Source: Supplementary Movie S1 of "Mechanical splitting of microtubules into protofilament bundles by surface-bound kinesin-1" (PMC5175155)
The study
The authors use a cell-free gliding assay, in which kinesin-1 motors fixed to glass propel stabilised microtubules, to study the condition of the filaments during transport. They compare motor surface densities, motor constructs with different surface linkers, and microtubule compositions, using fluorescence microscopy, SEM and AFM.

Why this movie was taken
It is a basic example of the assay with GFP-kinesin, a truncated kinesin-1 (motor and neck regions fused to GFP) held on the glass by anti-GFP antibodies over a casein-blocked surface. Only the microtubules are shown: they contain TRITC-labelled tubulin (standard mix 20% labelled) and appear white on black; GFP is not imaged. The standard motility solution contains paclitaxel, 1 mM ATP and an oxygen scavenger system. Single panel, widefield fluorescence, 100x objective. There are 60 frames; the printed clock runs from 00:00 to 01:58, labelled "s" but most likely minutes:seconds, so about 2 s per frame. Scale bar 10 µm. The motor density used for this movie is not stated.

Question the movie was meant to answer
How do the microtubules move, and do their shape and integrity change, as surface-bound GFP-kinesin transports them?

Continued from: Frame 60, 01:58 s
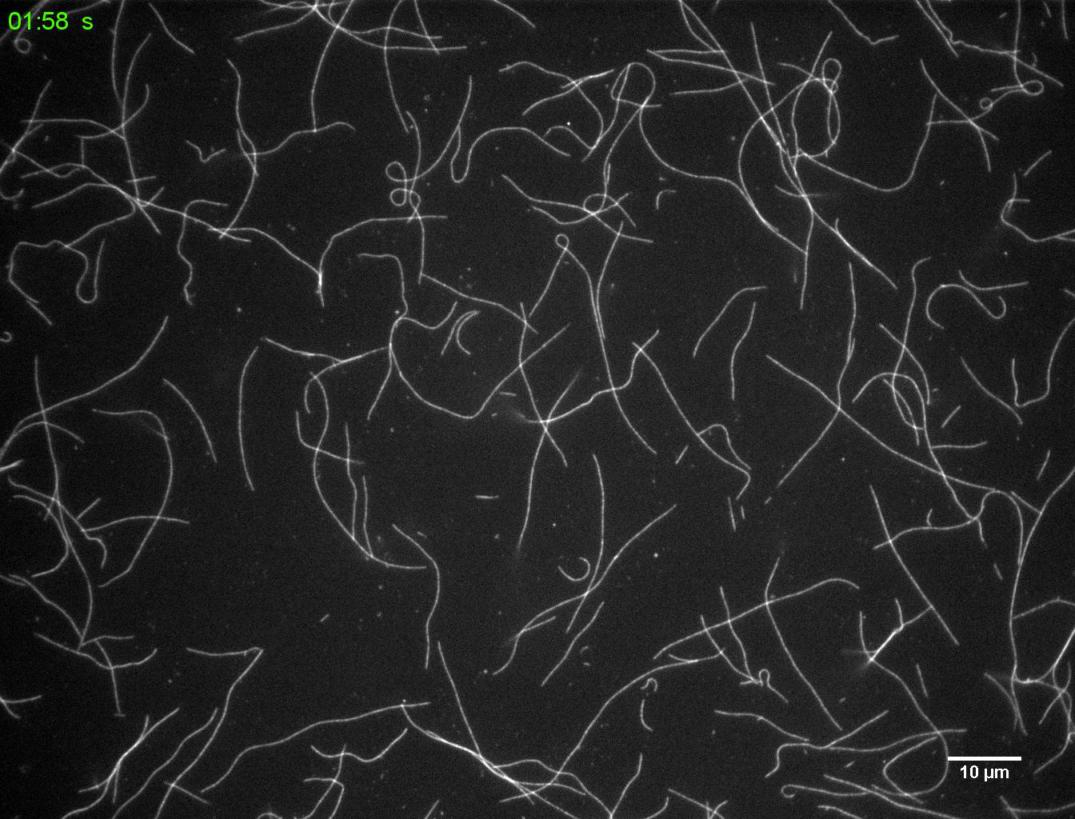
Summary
Kinesin-1 heads fixed to the glass hydrolyse ATP and push the paclitaxel-stabilised microtubules across it, presumably minus end first as in earlier work. From 00:00 to 01:58 isolated filaments glided along their own axes in many directions at a steady 0.4-0.5 µm/s or slightly less, with no visible stop. Lattice repeatedly followed the path taken by its leading tip, threading corners and loops that stayed in place while tails were drawn in.

Leading tips were the main source of bends and of damage. One tip forked at about 00:32 and its dim prong was shed by 00:44. A dim curl was left where a ring had opened (clear by 01:16), another separated from a re-curled filament by 01:24, and a scrap was left at lower left by 01:58. These pieces were about 1 µm or less; the three measured were roughly a quarter to two fifths as bright per length as their parents, and the two curls then turned in place. One isolated, doubled-back filament broke in two at about 01:56. Stretches that blurred and then sharpened were probably lifted segments recaptured by motors.

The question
The movie answers it directly. Microtubules glide continuously along their axes (compare 00:00 with 00:12), and bending is strong and often reversible (00:26 with 00:42; the ring of 01:28 opened and left nothing visible).

Integrity is not kept by every filament. Short ones split lengthwise during transport, shedding dim, curved pieces that are most simply read as protofilament bundles, and at least one broke across a tight bend. Long filaments followed from tip to tail kept roughly constant length. Not every fork is a split: the apex that parted at 01:50 was two filaments that had earlier joined one track. Brightness suggests missing protofilaments but cannot count them. With one undisclosed motor density and no comparison, the movie cannot link damage to motor number.

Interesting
First, splitting and turning go together. The tip that forked at 00:32 bent aside at 00:30, as reported for tip splitting under high-speed AFM [PMC5522458], and its parent curled into a ring within seconds. A partly opened, softer or curved lattice may explain rings that form without an obstacle. Confidence that pieces were shed is high; that they caused the curling, low. Ring brightness per length and AFM of the same filaments would test it.

Second, the shed curls keep turning in place, so motors probably still drive them and their curvature sets a circular path. Confidence is moderate, because a loosely held piece could also swivel by thermal motion. Lowering ATP should slow the first and not the second.

Third, some tracks persist: a small loop above the field's centre occupies the same place at 00:58, 01:30 and 01:58. Confidence is high that the shape persists, moderate that one long filament keeps feeding through. Fiducial marks on the lattice would show feeding, and sparser motors should loosen the track.

